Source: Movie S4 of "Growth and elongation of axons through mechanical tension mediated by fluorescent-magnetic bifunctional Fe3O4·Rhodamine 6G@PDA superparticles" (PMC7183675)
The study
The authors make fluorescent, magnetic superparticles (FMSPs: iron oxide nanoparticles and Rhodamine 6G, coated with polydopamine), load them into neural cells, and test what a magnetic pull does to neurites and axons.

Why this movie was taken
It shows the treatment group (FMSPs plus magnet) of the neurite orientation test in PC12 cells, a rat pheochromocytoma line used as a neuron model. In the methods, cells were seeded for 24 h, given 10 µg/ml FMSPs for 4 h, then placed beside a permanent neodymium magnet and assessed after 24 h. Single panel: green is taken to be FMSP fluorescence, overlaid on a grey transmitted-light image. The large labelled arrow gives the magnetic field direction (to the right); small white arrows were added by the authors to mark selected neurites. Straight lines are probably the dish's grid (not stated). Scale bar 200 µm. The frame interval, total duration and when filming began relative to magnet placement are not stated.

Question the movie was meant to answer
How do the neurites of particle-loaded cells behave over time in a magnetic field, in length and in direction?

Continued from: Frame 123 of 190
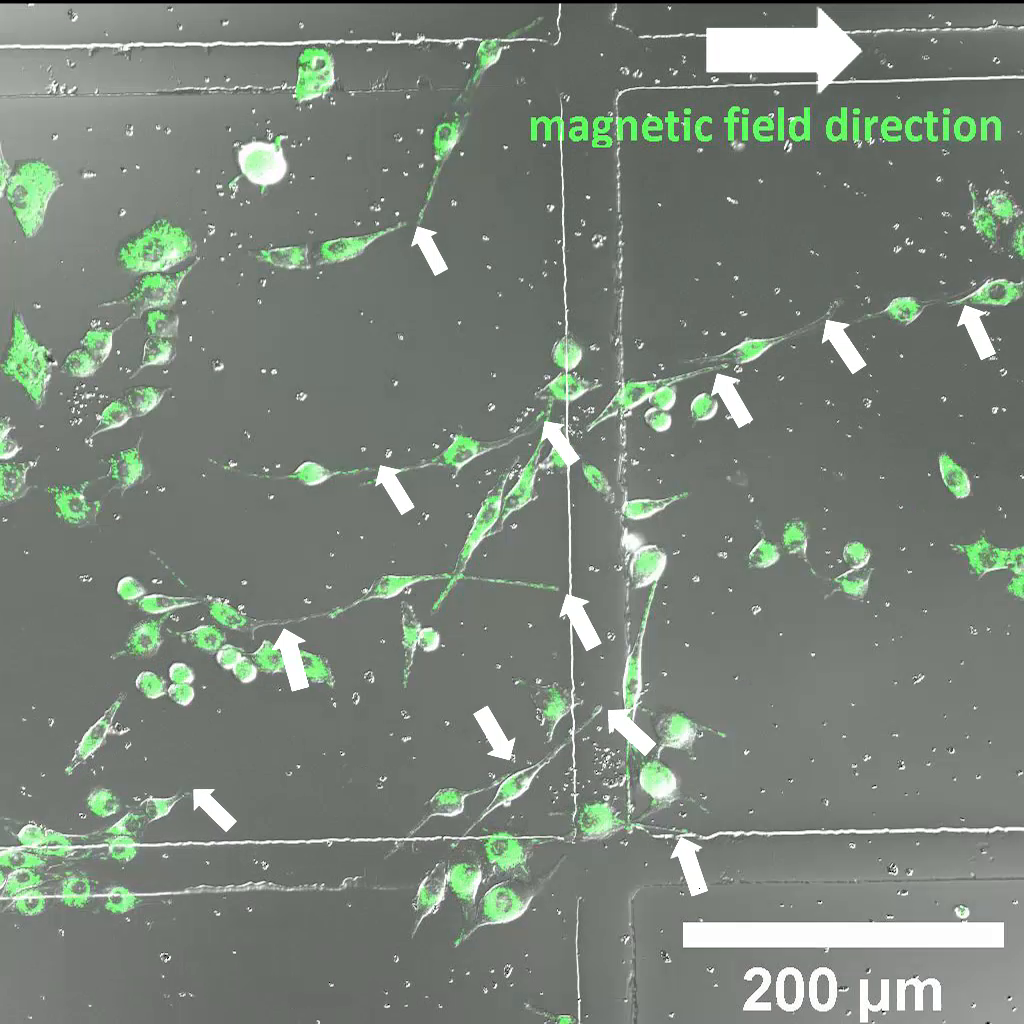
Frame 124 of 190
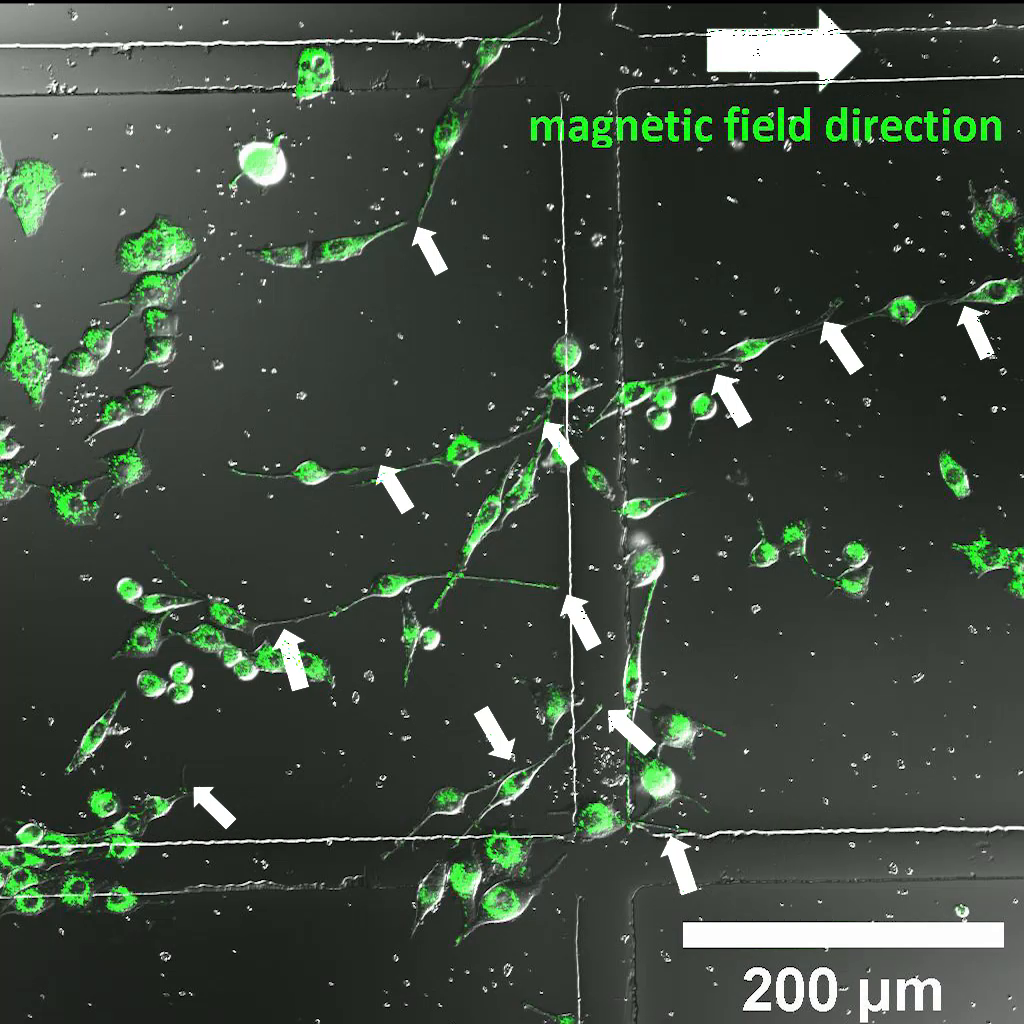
The PC12 population barely changes in this single step, which tells us that most neurites are held by their adhesions while only a few tips are remodelling. The left mid-field cell's process facing away from the magnet draws back by about 15 µm, removing half of what it had just regrown, while its soma stays in place and its magnet-facing side looks unchanged. A loss this fast fits a growth cone letting go, but one step cannot show whether it will last.

A round, refractile cell under the chain does the opposite: it pushes a short stub out to a thin process of about 15 µm, steeply across the field, with no FMSP signal resolved in it. Actin or microtubule assembly can therefore start a process in a barely spread cell without any magnetic lead.

The round daughters in the crowded group beside the left mid-field neurite stay refractile. The long mid-field neurite, the upper pair and the chain toward the magnet all hold their positions, so there is no collective shift along the field. The FMSP grains look crisper mainly because the background darkens, not because of new uptake.

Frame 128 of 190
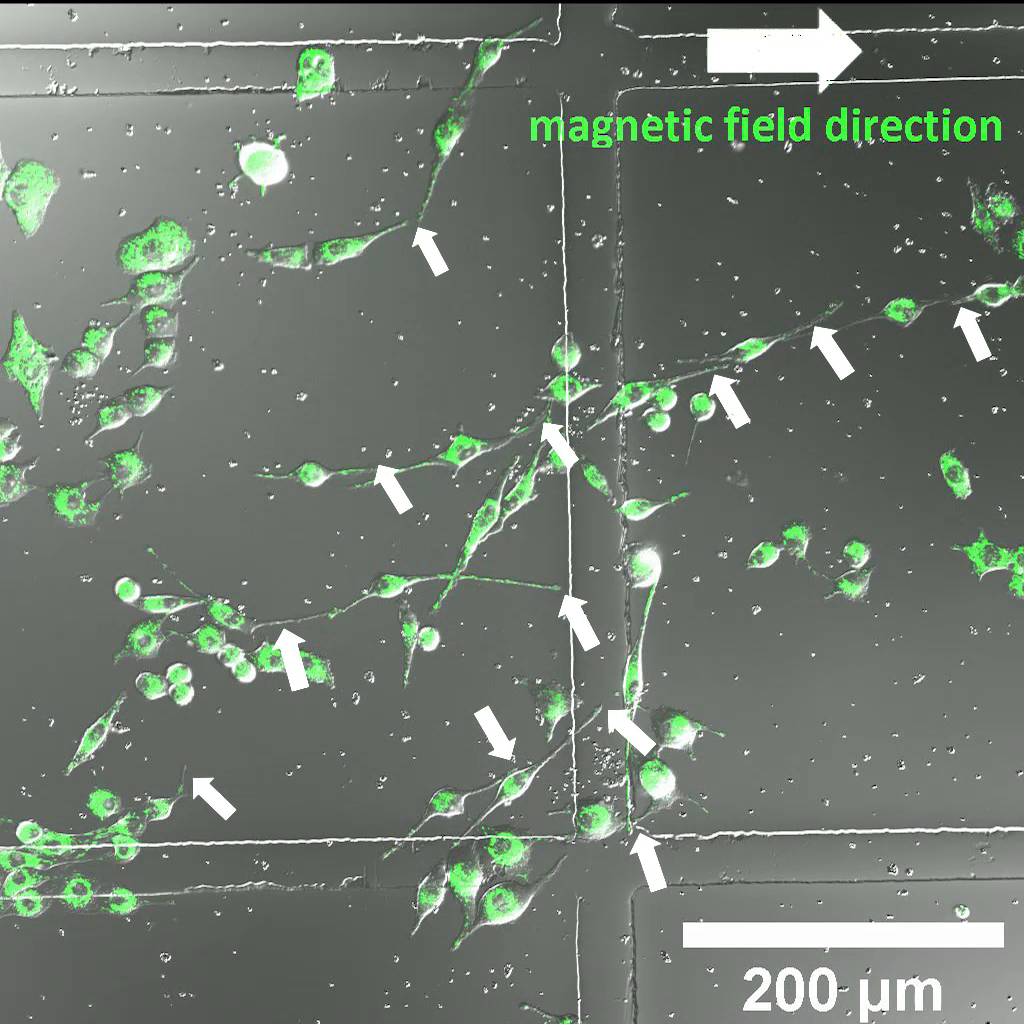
The PC12 cell near the lower junction now loses most of its magnet-facing process, roughly 30 µm. Most of the loss comes in an abrupt first step and leaves a short stub, while the soma barely moves. A growth cone losing its grip, with actomyosin contraction pulling the shaft in, would probably explain this speed. Loaded cytoplasm and a field-aligned course therefore do not secure a neurite, whereas the neighbouring bipolar cell's steep process persists.

The left mid-field cell continues the retraction seen earlier, drawing its tip in by about 15 µm more gradually from the side facing away from the magnet. Losses thus occur in both directions.

Growth also ignores the field in one case: the round cell under the chain lengthens its new thin process to almost 30 µm, steeply across it. The next chain cell toward the magnet flattens from round to spindle-shaped, while the long mid-field neurite and upper pair hold. The paler FMSP signal comes with a brighter background, so it does not indicate particle loss.

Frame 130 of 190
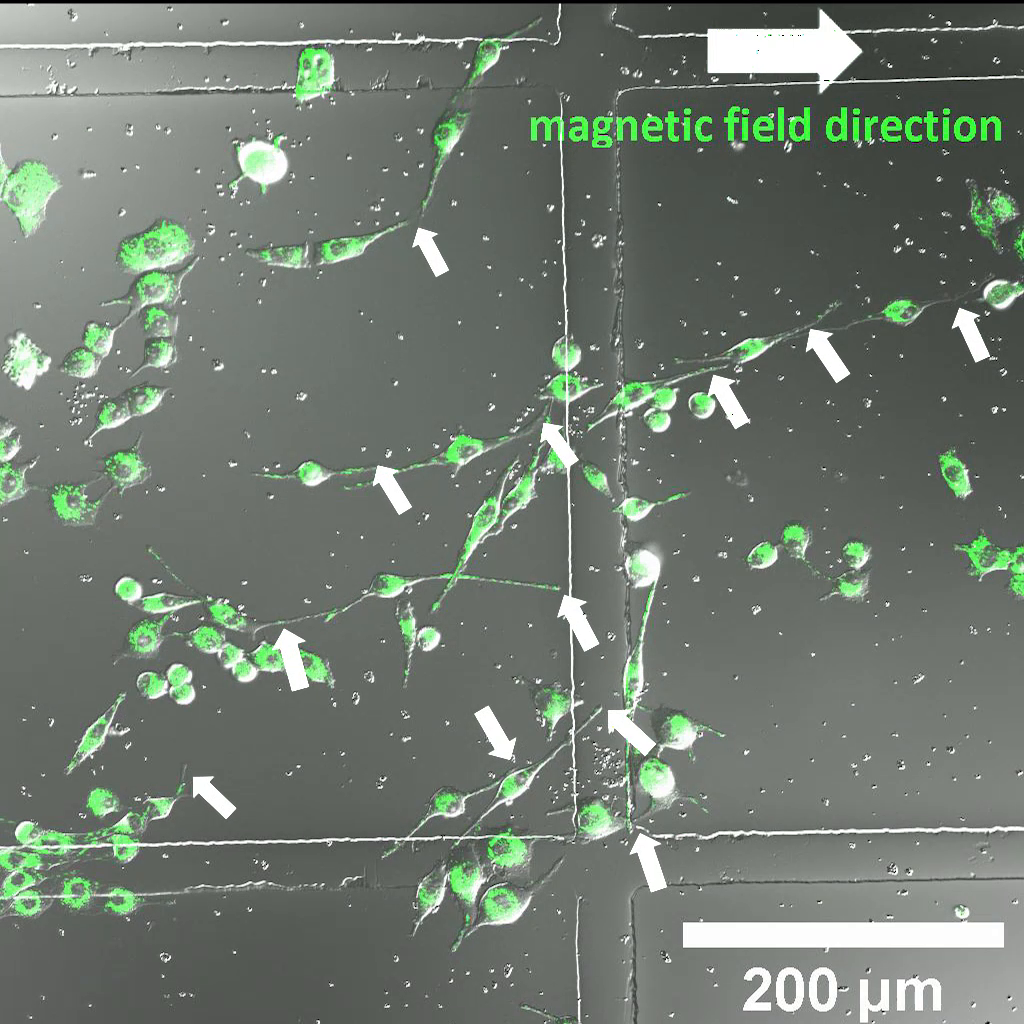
A PC12 cell appears to start dying at the far left of the field, so death now joins mitosis and retraction in remodelling the population. This flat, FMSP-loaded cell keeps its spread shape for one step, then collapses abruptly into a smaller, knobbly, refractile body. Such blebbing suggests apoptosis, in which actomyosin contraction detaches the membrane from its cortex. Its spread, loaded neighbours stay intact, so this one loss cannot be attributed to particles or field.

The chain cell nearest the magnet progressively shortens and becomes round and bright-rimmed, probably preparing for mitosis, though no division is visible yet. A thin link to its neighbour remains, perhaps the neighbour's neurite or a retraction fibre.

The steep process newly made by the round cell under the chain disappears in one step, so it was a brief protrusion rather than established growth across the field. The long mid-field neurite and upper pair hold, showing no collective magnet-ward shift.

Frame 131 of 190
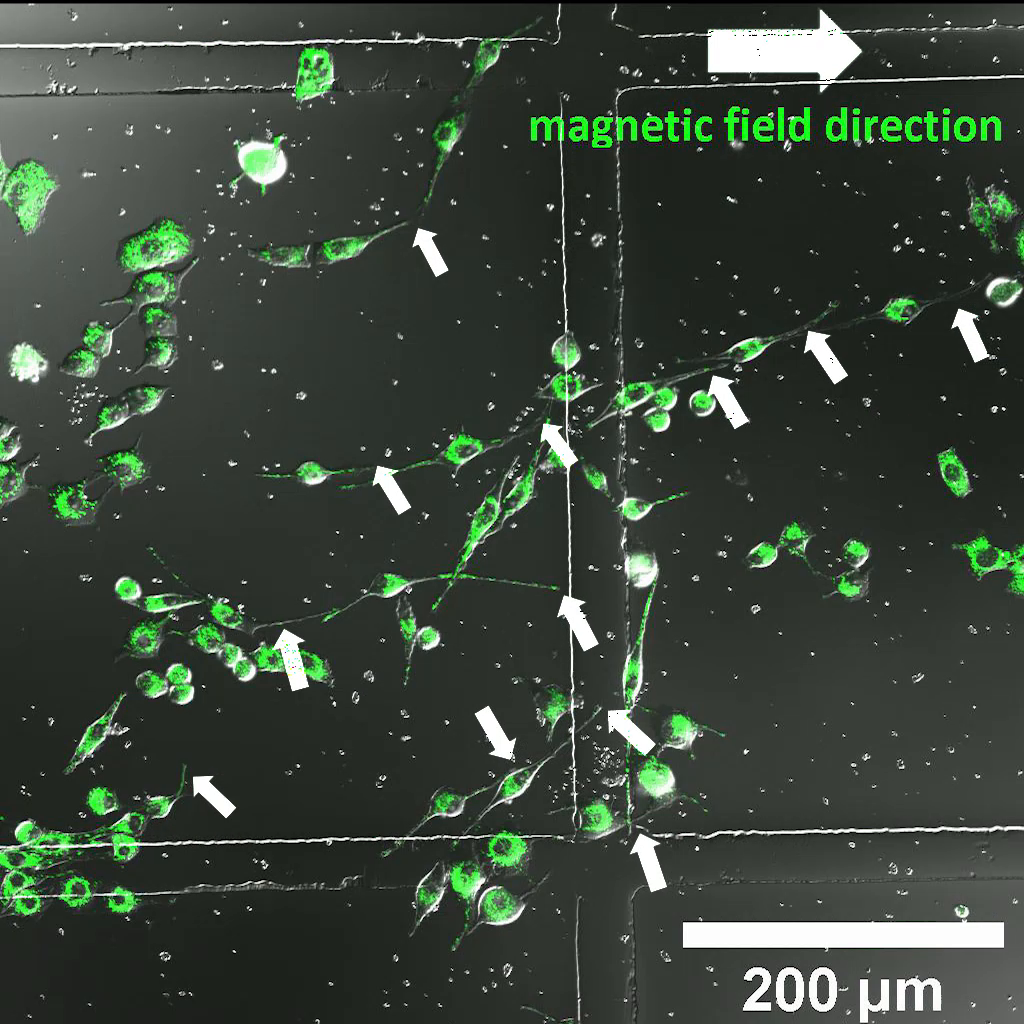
The dying PC12 cell at the far left condenses further, which strengthens the case for apoptosis. Its knobbly body shrinks from roughly 30 to 25 µm across and becomes more compact, probably because the cortex keeps contracting as the cell loses water and its adhesions. Its loaded neighbours remain spread, so the death still looks like an isolated event.

The chain cell nearest the magnet stays round and bright-rimmed in nearly the same place, but no cleavage is visible, so mitosis remains only the likely reading. The thin process from its neighbour still reaches its edge. Because this process survives the rounding, it is more likely the neighbour's own neurite than a retraction fibre. Below the lower grid line, a second loaded cell goes from flat to round and bright-rimmed in this one step, while tapered processes still anchor it on both sides; mitotic entry is again the likely reason.

Elsewhere, the arrowed neurites, the upper pair and the left mid-field cell's shortened process hold their positions, so adhesion dominates over this step and no collective pull toward the magnet appears. The crisper FMSP grains accompany a darker background and do not indicate uptake.

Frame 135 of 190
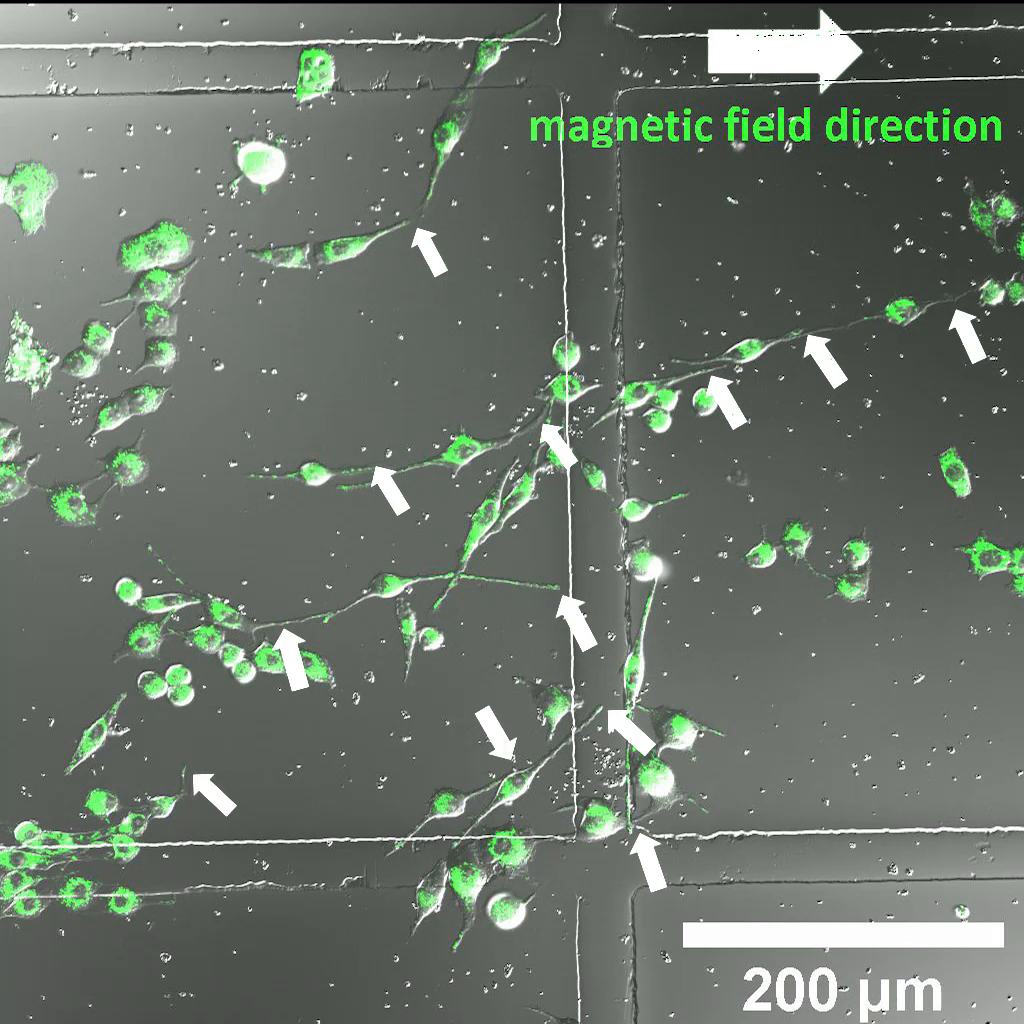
The chain cell nearest the magnet completes mitosis, confirming the earlier reading of its rounding. It cleaves in a single step into two touching FMSP-loaded daughters, which lie nearly along the chain and the field. Their bright rims then fade as they probably begin to re-adhere. The neighbour's thin process still reaches them, which again suggests it is the neighbour's own neurite. Retained adhesions could have set this division axis, so its alignment with the field is not evidence of magnetic steering.

The next arrowed chain cell keeps its magnet-pointing branch at first, then abruptly loses about 25 µm of it while its soma stays put. Sudden detachment and actomyosin contraction probably explain this: the pull did not secure even this favourable, loaded branch.

The dying cell at the far left spreads into an irregular, granular cluster, consistent with apoptotic fragmentation. Below the lower grid line, the recently rounded cell draws in its processes to a short magnet-facing stub and stays refractile without cleaving. The long mid-field neurite holds.

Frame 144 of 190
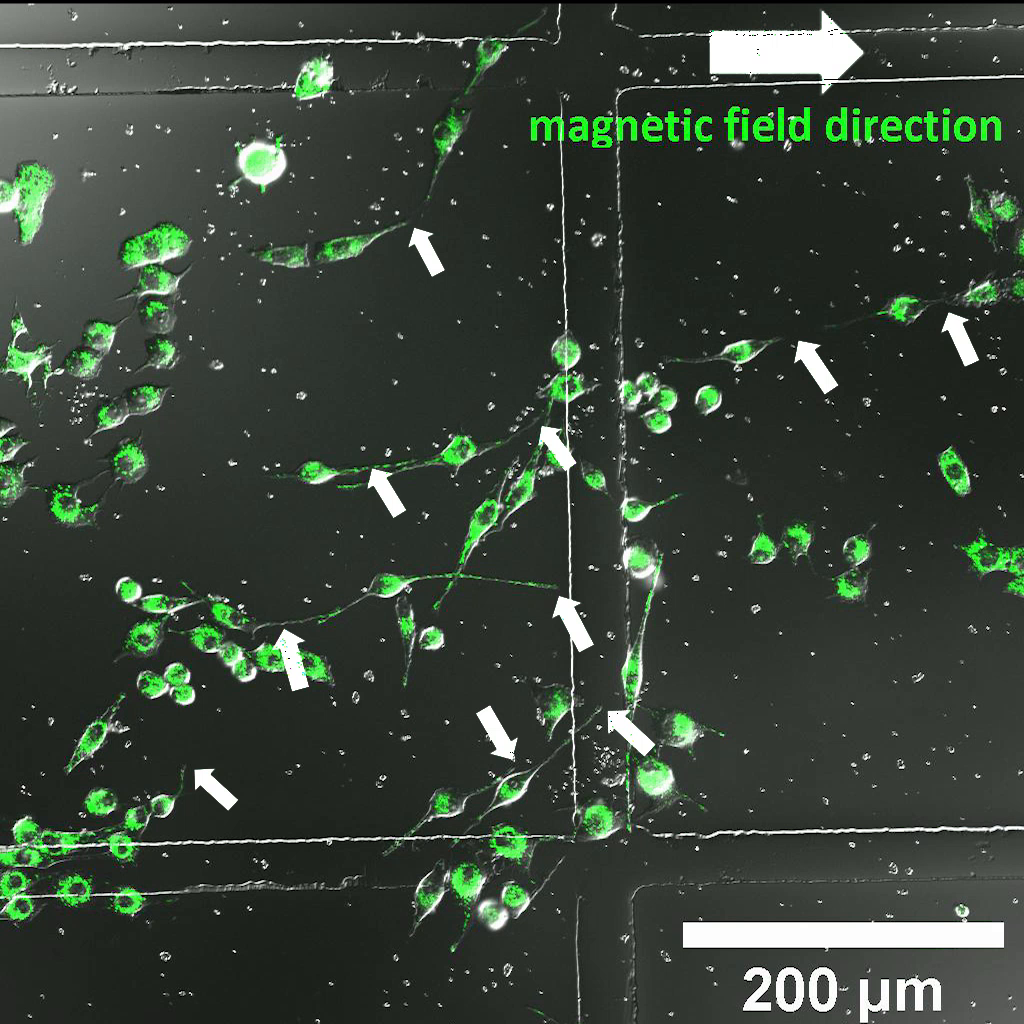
Mitosis again erases a process that favoured the magnet. The bipolar cell under the chain quickly withdraws its roughly 45 µm magnet-facing process along with its opposite one, rounds up and splits into two FMSP-loaded daughters, obliquely near its old axis. The round cell below the lower grid line also divides, confirming that its rounding was mitotic, and one daughter promptly extends a process along the line of the mother's magnet-facing one. The earlier daughters nearest the magnet have now flattened along the chain.

The link between the two leading chain cells holds at first, then parts late, leaving tapered ends on both sides while the somata barely move. Opposed tension may have broken a weak contact; no visible towing accompanies the break. The long mid-field neurite keeps its tip.

At the far left, the blebbed cell sheds small granules and its blebs subside, leaving a shrunken, jagged body held by thin strands and partly hollowed on one side. It does not rebuild a smooth lamella, so this looks more like the collapsed remnant of a dead cell than recovery.

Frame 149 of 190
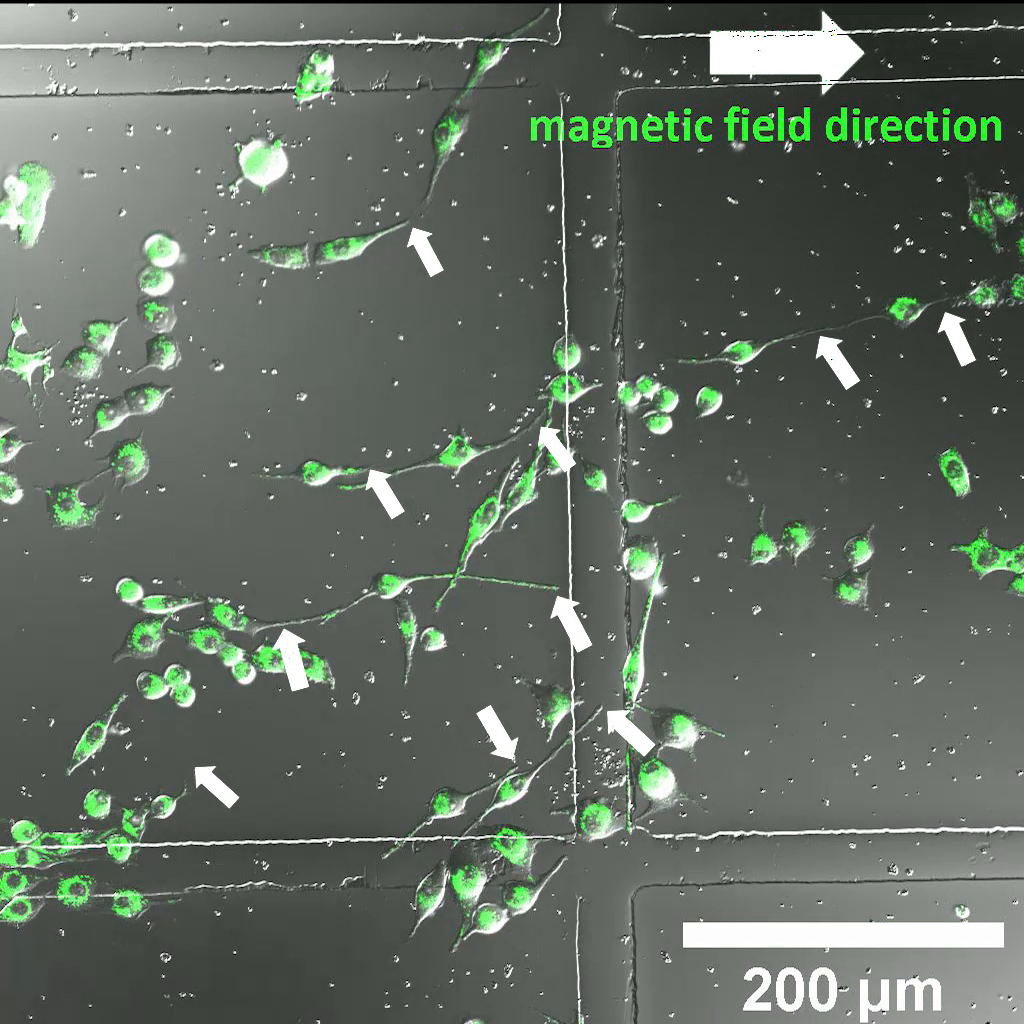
The two leading chain cells regain a continuous link, so their separation was brief. Thin processes extend across the roughly 25 µm gap, and by the middle of the interval a fine thread spans it while both somata stay almost still. Opposed growth cones probably met again along an adhesive track. The thread may also have stayed intact below detection, so the earlier reading of a broken contact is less secure. Its near-alignment with the field could reflect the neighbours' positions as much as the pull.

The divided cell below the lower grid line re-flattens, and one daughter thickens a process obliquely toward the magnet along a faint thread already there, again suggesting inherited attachments. Meanwhile, the flat, two-lobed cell atop the left column abruptly rounds, as does the cell beneath it, perhaps for mitosis; no cleavage is visible yet.

The lower-left arrowed neurite appears to shorten by about 10 µm, while the long mid-field neurite holds. The brighter background, rather than particle loss, probably dulls the FMSP signal.

